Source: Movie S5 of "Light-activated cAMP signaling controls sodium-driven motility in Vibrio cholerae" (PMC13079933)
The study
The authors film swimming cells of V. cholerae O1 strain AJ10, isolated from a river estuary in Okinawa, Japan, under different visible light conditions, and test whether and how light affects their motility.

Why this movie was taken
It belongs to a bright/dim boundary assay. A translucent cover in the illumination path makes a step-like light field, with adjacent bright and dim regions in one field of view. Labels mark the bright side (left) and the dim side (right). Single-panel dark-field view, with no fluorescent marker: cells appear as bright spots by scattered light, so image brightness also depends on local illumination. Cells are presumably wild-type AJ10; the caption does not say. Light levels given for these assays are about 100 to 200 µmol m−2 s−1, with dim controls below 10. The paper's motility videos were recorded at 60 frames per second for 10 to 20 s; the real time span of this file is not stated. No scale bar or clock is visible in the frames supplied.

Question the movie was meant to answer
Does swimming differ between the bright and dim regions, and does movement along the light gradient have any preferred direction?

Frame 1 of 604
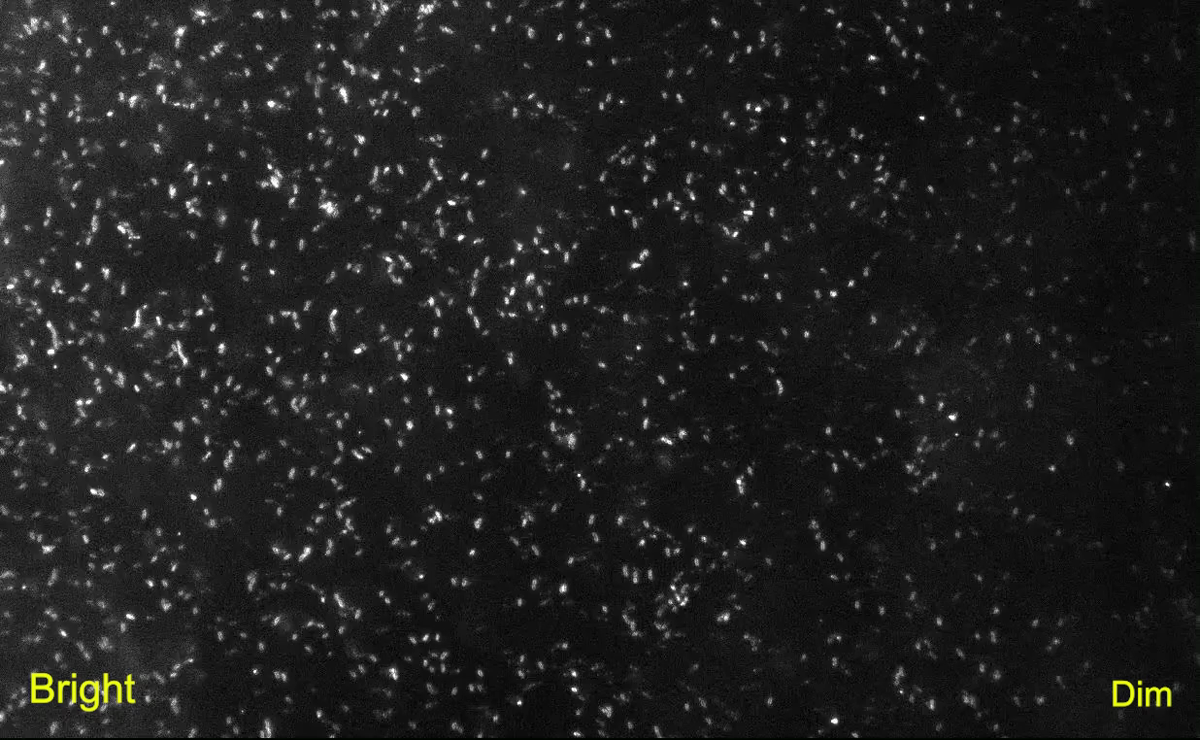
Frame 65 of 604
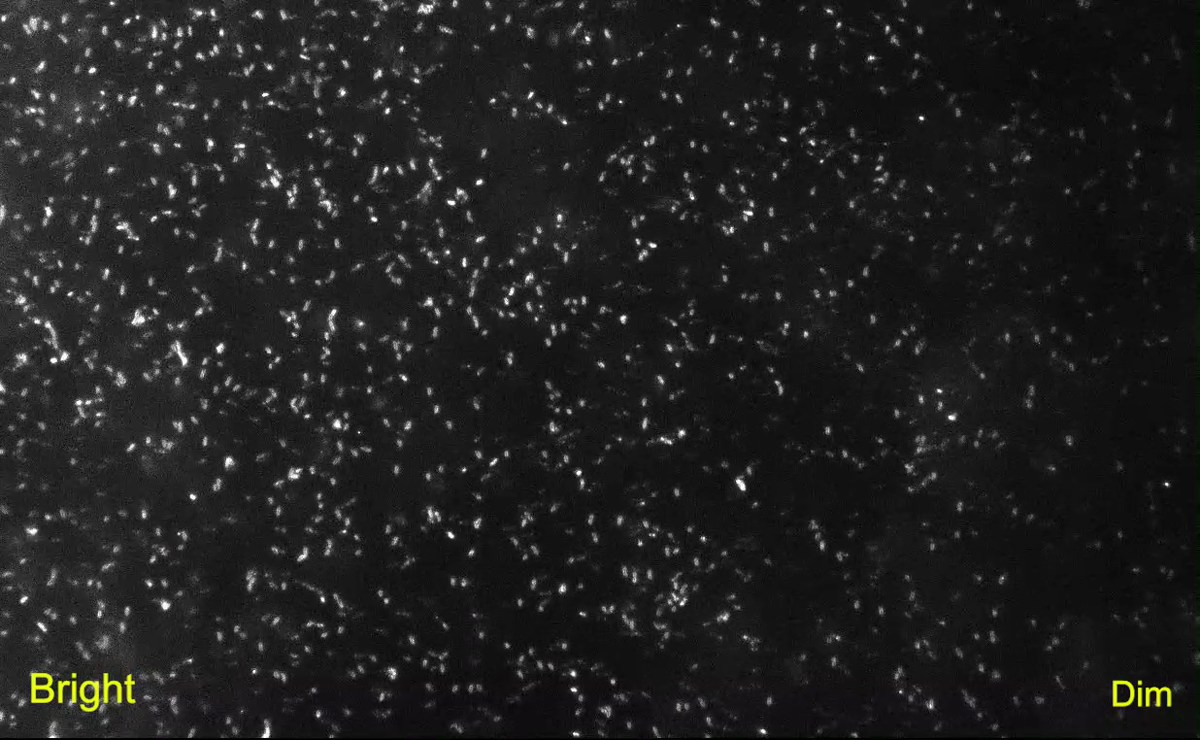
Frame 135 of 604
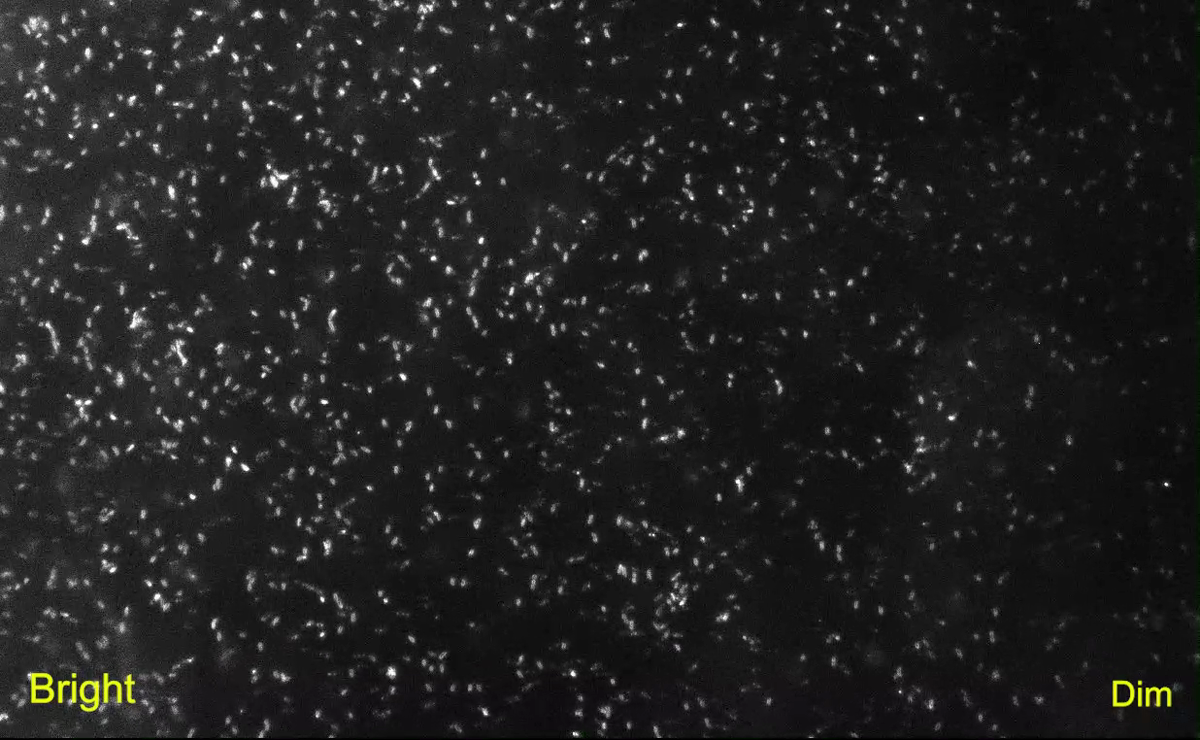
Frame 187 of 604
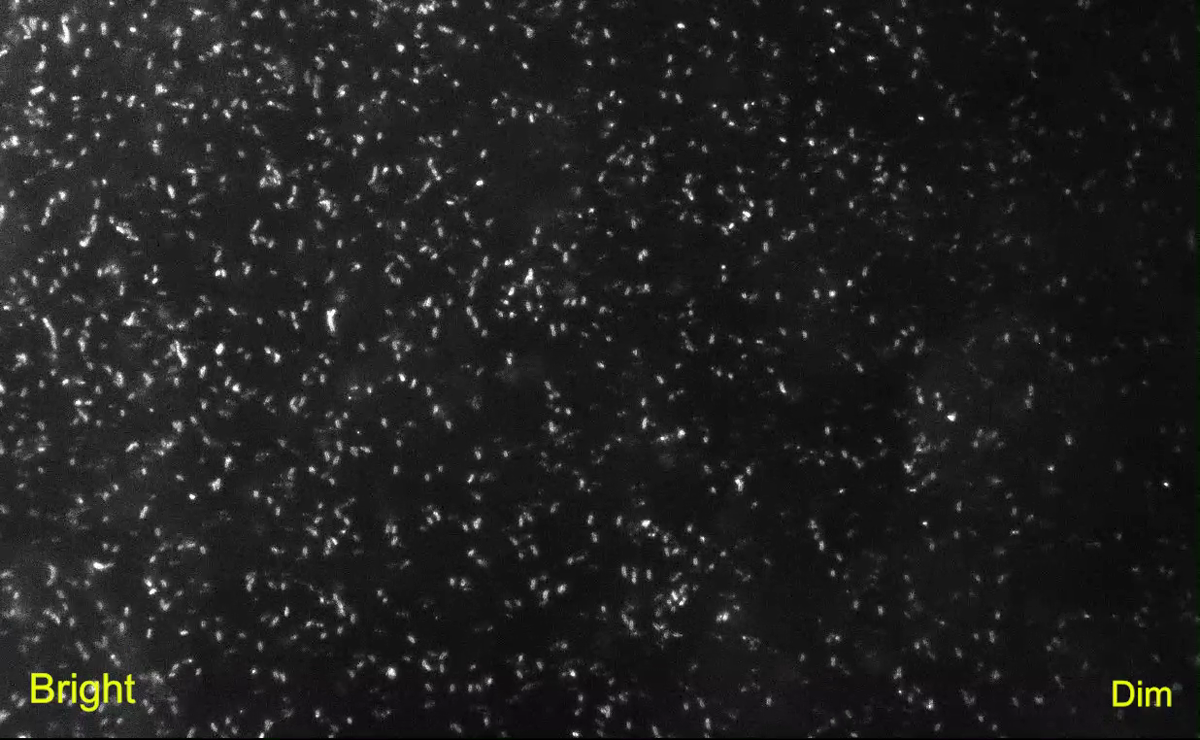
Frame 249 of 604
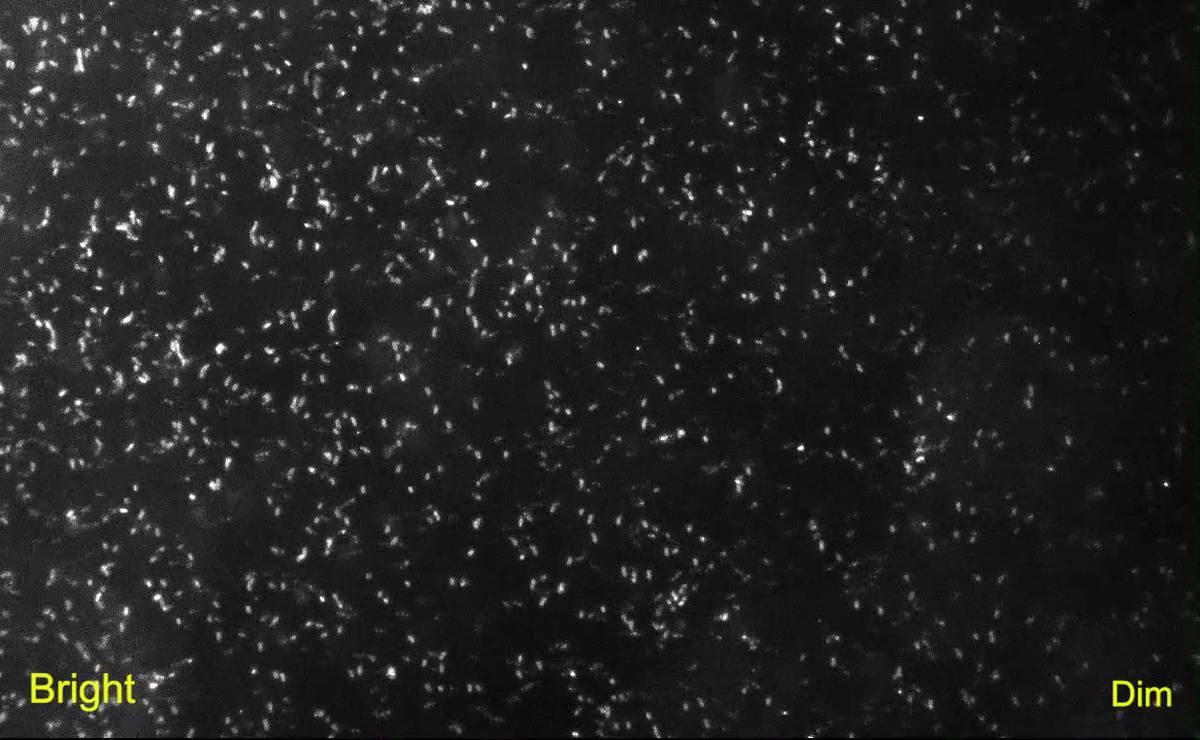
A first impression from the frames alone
Light level goes with how many cells swim, not how fast they swim. The tracked counts in the notes give about 83 swimmers at a time in the brightest quarter and about 4 or 5 in the dimmest. That is roughly twelvefold when scaled to held cells, which remain visible on both sides. Swimmers on the two sides move at nearly the same pace, about 15 and 14 body lengths per second if the file runs at 60 frames per second. Inference: cells may switch between motile and non-motile (or near-surface and away-from-surface) states with light, rather than tuning motor speed. A simple fall in sodium-motive force would be expected to slow swimmers as well as reduce their number. A tilted focal plane, a local depth difference or sample history could give the same pattern.

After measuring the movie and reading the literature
Swimmer numbers fall before the light dims
In this one movie of cholera bacteria about fifteen times more tracked cells swim at the bright end than at the dim end, at nearly the same speed, but most of that fall happens where stuck cells look equally bright, so local light alone does not readily explain it.

The first reader saw many swimming cells on the bright side, few on the dim side, and nearly equal speeds. In this one movie (1751 tracks) that is in the pixels. With thresholds scaled to how brightly stuck cells scatter light, about 70 swimmers per frame are tracked in the brightest quarter and 4.6 in the dimmest, or 84 and 6.8 at a lower threshold. Stuck cells fall only from 239 to 181. Dim-side swimmers are about 9% slower.

Faint swimmers could be missed. Bright-side swimmers dimmed and pasted into the dim quarter are recovered, but video re-encoding removes many at the far right, so the dim count is a lower bound. In the middle of the field most survive, so the main fall is real. Stuck cells are equally sharp everywhere, and out-of-focus flicker falls as well to x~750.

The cause cannot be tested here: no file reverses the light, shows this chamber under uniform light, or maps intensity. What can be measured does not favour the reader's switch. Stuck-cell brightness is roughly flat over the left 700 pixels and halves near x=950, yet swimmers have dropped fourfold by x=700. Visible stops and starts are rare and balanced, 32 and 26 in all, and stuck cells do not accumulate on the dim side. In S1, S2 and S6 median speed rises at light-on (3 of 3) and swimmer number does not (0 of 3). This is a weak control: only S6 has many stuck cells to recruit.

Some measurements go the other way. Diffuse background falls twofold over the left field, which might be a real light gradient. Left-edge swimmers rise slightly with time. The paper reports a higher motile fraction in light across many fields (Fig. 1C).

The best reading, at about even odds, is a standing gradient of motile cells that shares an axis with the light step. Oxygen or a chamber edge is only a candidate; confined E. coli make similar zones by oxygen depletion. Light switching with long memory remains possible.

The paper already reports motile fraction rising toward the bright side, 0.24 to 0.35 (Fig. S1B), with speed rising about 30% and a brightward flux excess (Fig. 2). This file shows about tenfold, 9%, and crossings that lean dimward at x=150 and 300 (84/61, 46/26; p=0.07, 0.02) with none clear at x=600. The useful message is a possible confound, which reversing the light over the same cells would settle.

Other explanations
(a) Light-driven motile/non-motile switching (the reader's inference): about 0.2. For: sign is right; the paper's Fig 1C and S1B report it; background light may fall across the left field. Against: mismatch with held-cell brightness, balanced stops and starts, no held-cell excess on the dim side, no added swimmers in S6. A sink beyond the boundary could shape the bright field by diffusion; crossings at x=600, 750, 900 show no net dimward flow (bright-to-dim/dim-to-bright 15/17, 4/7, 5/8), but numbers are small.
(b) Brightward accumulation: about 0.15. For: left edge rises slightly with time; paper's Fig 2D; crossings at 750 and 900 lean brightward (7 of 11, 8 of 13). Against: crossings at x=150 (84 dimward, 61 brightward; p=0.07) and x=300 (46, 26; p=0.02), which alone survives no correction for several positions; x=450 is 24/17 (p=0.35), x=600 15/17.
(c) Depth or tilted focus: about 0.05. Held-cell width is flat (6.4 to 5.8-6.2 px), and gain-scaled out-of-focus flicker also falls, 4.3 to 1.4 by x~750. It rises again to 2.2 at the far right, probably noise divided by low gain, so depth is not excluded there. A wedge-shaped chamber is untested.
(d) Detection or compression loss: about 0.05 as the whole effect; likely large beyond x~1000.
(e) Density inverse to speed (photokinesis): wrong sign and far too small for a 9% speed change.

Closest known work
PMC13079933 (source; passages, Figs 1, 2, S1 opened): same assay; motile fraction already reported to rise toward the bright side, with a 30% speed rise. Left as new: only that in this file the swimmer gradient is larger, is not matched to held-cell brightness, and comes with a 9% speed change.
PMC12541401 (opened): confined E. coli form a motile oxygenated shell about 300 um wide and an immotile core; motile/immotile zonation without light. Different species and higher density; oxygen measured there, not here.
PMC6092124 (opened): photokinetic E. coli, density inverse to local speed; opposite sign here.
PMC4398553 (opened): V. cholerae speeds with Na+ motor variants, >90% motile; no light.
PMC8478464 and PMC8088521 (seen in search only): V. cholerae tracking, no light in the abstracts shown.

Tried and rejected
Detection failure as sole cause (paste-in and re-encoding). Focus tilt over x=0-750 (widths and flicker). Drift: about 1.9 px, equal at all x. Saturation hiding a light gradient. In-frame switching: no imbalance found, but the stop detector was not checked by eye. S4 gave 780-1132 detections per frame, mostly noise at the low threshold, and was discarded. S7 gave 7-11 slow tracks, no use as a count control.

